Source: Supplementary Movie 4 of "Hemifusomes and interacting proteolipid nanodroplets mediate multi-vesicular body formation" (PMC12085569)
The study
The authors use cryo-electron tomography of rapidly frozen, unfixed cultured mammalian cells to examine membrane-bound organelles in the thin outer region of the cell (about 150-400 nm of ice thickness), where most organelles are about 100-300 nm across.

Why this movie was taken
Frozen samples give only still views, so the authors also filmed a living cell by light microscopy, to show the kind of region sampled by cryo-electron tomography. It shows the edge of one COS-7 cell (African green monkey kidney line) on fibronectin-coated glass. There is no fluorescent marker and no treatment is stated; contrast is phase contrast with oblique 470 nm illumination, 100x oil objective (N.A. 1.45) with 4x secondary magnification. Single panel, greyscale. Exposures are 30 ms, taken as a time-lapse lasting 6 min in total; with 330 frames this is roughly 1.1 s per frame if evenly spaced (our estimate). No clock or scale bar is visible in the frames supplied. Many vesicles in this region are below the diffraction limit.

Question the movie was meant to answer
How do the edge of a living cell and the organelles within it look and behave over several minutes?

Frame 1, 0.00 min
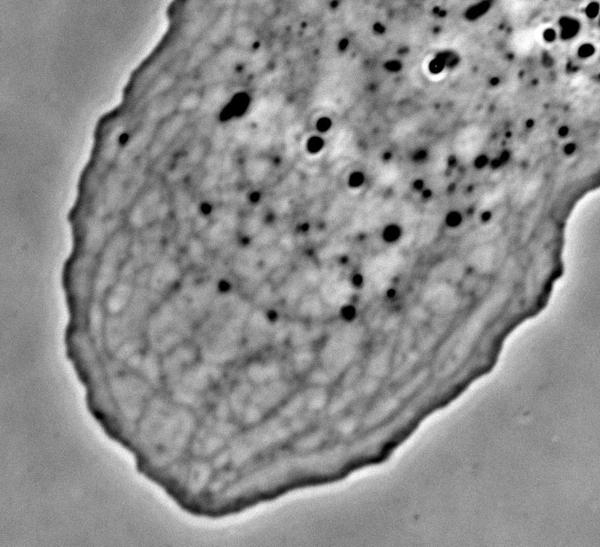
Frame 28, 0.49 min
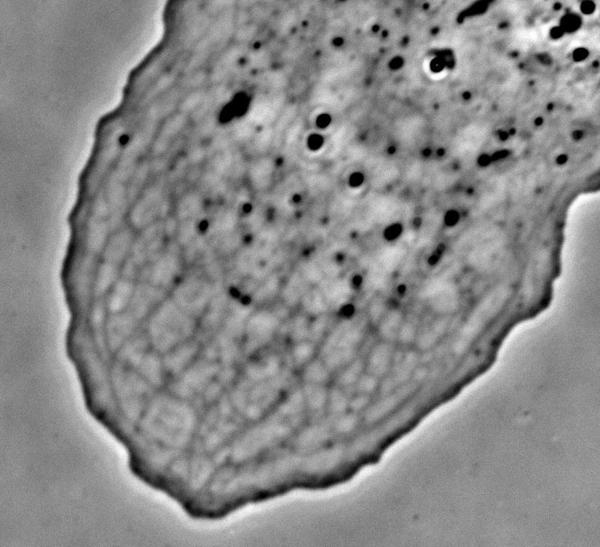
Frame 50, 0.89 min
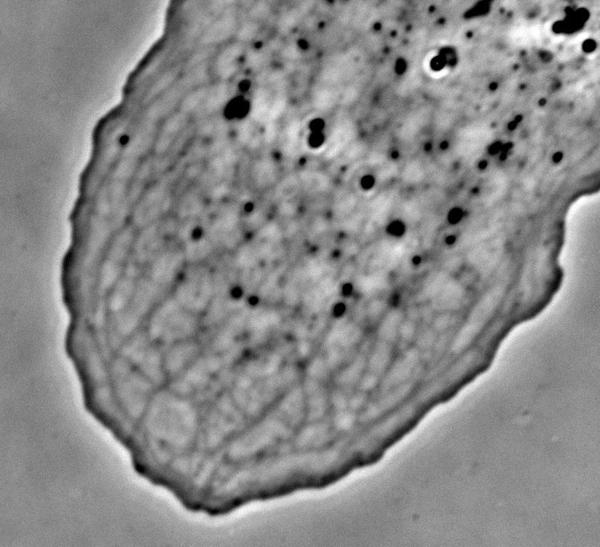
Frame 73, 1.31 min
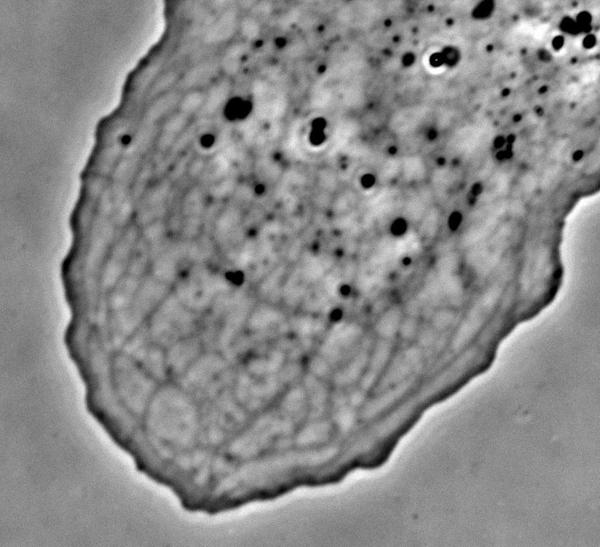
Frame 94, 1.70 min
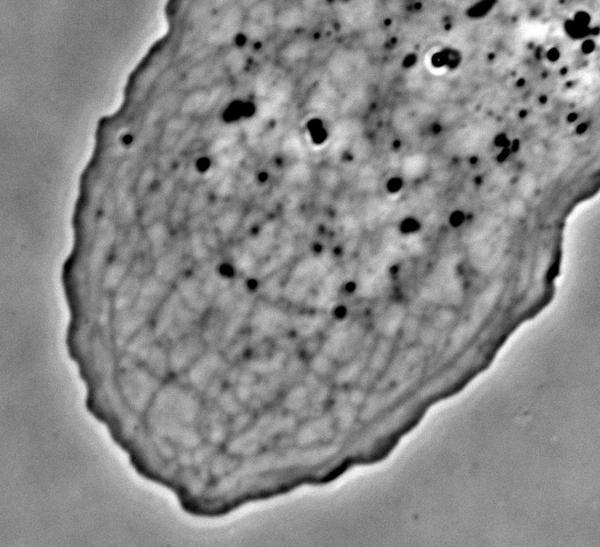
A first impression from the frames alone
The 'stationary' large organelles all creep toward the cell body, starting before the margin visibly retracts. The notes treat these bodies as nearly fixed. Compared across the whole movie, each ends displaced inward by roughly one to two of its own diameters (estimated by eye). Specks on the glass outside the cell keep their places, so stage drift is unlikely. The halo-rimmed body has already shifted by about 2.5 min, before the opposite margin clearly pulls in, and the tip also creeps in slightly. Small organelles meanwhile run both ways. The slow bodies may be passive markers of a bulk inward flow or actomyosin contraction that precedes the edge retraction, so the retraction would be the late, visible end of a longer contraction. Dynein acting on each body separately is an alternative, but it would not by itself give similar drift in scattered bodies.

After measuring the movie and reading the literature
The cell's outer interior steadily drifts inward
In the thin edge of the one cell filmed, the network of fine internal strands slides slowly toward the cell body from the first frame, and most organelles that are not moving by themselves drift the same way, while the outline of the cell mostly stays in place.

What drives the movement was not tested: there is no cytoskeletal label, no drug and only one cell.

The first reader saw that the large, slow organelles all end nearer the cell body. For the slow ones this holds: 5 of 5 bodies or pairs that I followed moved inward by 26 to 39 pixels after a 2-pixel stage drift was removed. It does not hold for every large body, because one of similar size ran outward across the field. The halo body had moved about 11 pixels by 2.55 min, before the left margin's sharp retraction at about 4.3 min.

The needed test was the fine mesh, with dark organelles masked. It moves inward at 144 of 147 positions and at 13 of 13 positions mostly free of dark bodies, at a median 0.093 pixels per frame. Bare glass gives under 1 pixel in total, and an added synthetic drift is recovered.

Passive carriage makes a second prediction: quiet organelles should match the flow at their own position. Of 23 such tracks, 19 move along the local flow and 17 lie within 45 degrees of it. They fit their own local flow better than flow borrowed from other places (p about 0.001). A stricter prediction came out weakly: step by step, bodies and distant mesh correlate at only 0.02 to 0.49, and four of the 23 quiet tracks go the other way. So bulk flow sets the average drift, while bodies add motion of their own.

The claim that retraction is the late end of a contraction is not supported. The flow has no onset within the movie, its speed rises slightly and at only 89 of 147 positions, and other margins stay nearly still above equal flow. At the left margin the edge retracts at about 0.45 to 0.5 pixels per frame in four of five late windows and pauses in the other, outrunning the flow inside it. A slight net convergence leaves some room for contraction, and cause and effect near the moving edge cannot be separated.

Ordinary actomyosin retrograde flow is the likely driver by inference; an inward-pulled microtubule and ER array would look the same.

The paper uses the movie only to show rapid organelle motion; Fig. 1 and Supplementary Fig. 1 show cryo-EM. Bulk flow carrying embedded organelles is described in PMC11142150, and lamellar actomyosin flow in PMC3978067. What remains new is one label-free COS-7 example, of modest interest.

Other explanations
1. Stage drift: specks moved 2 px, in x oppositely. Under 0.02.
2. Motors (dynein) acting on each body separately as the main cause: does not explain the moving mesh or the place-matched velocities, but the weak step synchrony and 4 of 23 contrary tracks leave room for a share. About 0.15.
3. Microtubule/ER array pulled inward by dynein or sliding, carrying attached organelles: predicts the same images; not separable here. About 0.25 as driver.
4. Progressive contraction ending in edge retraction: about 0.12. For: slight net convergence, -3.4e-4 per frame (bootstrap CI -3.9 to -2.9e-4), and a small speed rise, late minus early +0.007 px/frame (CI 0.002-0.019), rising at only 89 of 147 positions. Against: flow has no onset in the movie; at left y=200 flow is 0.10-0.12 px/frame while the edge goes 0.01-0.03. At y=340 the edge goes 0.44-0.53 in four of the five windows after frame 240, but -0.01 in frames 256-270; flow is -0.00 to 0.26 at 28 px and -0.06 to 0.09 at 90 px inside, so retraction is local and outruns the flow. A local strengthening near the edge after retraction starts (110-frame means 0.098, 0.110, 0.199) may be a consequence or bias from the moving edge.
5. Response to 470 nm light: no pre-imaging baseline, so not excluded; about 0.1.
6. Correlation bias by moving vesicles: unlikely, given 13 of 13 mostly body-free positions and kymograph streaks.

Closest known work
Nearest: PMC11142150 (opened), an active-fluid model paper. It states that bulk flow moves crosslinked microtubules, actin, intermediate filaments and embedded organelles, that in neurons docked mitochondria and phase-dense objects share the velocity profile, and that a myosin II convergence zone helps drive retrograde flow in crawling cells. Same: embedded bodies as passive markers. Differs: modelling of published neurons, keratocytes and others, not label-free COS-7. Left as new: one label-free COS-7 example with mesh and organelles measured together.
PMC3978067 (opened): U2-OS lamellar actomyosin flows rearward, uniformly radial in controls. Same: centripetal lamellar flow. Differs: labelled myosin; in the passages read, organelles not followed.
PMC7759381 (opened): frog egg extract, microtubules, ER, organelles and F-actin co-move. Differs: cell-free asters, outward.
PMC11285874 (abstract only): lamellar retrograde flow as background.
From memory, untested: older work on rearward movement of microtubules and ER in lamellae; two guessed ids were not readable.

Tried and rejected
Nearest-spot following failed for bodies starting at (205,208), (223,285) and (349,313), which jump to neighbours; not used. Near-body mesh correlation replaced by mesh at 55-100 px; step synchrony there came out weak, against the tightest passive reading. The first registration failed on a software option; speck tracking used instead. No conversion to micrometres: no pixel size given, no scale bar in the frames, no clear cutoff in the power spectrum. The idea that the edge simply joins the flow fails at y=340, where it outruns it. Untestable here: blebbistatin, labelled actin or myosin, a second cell.

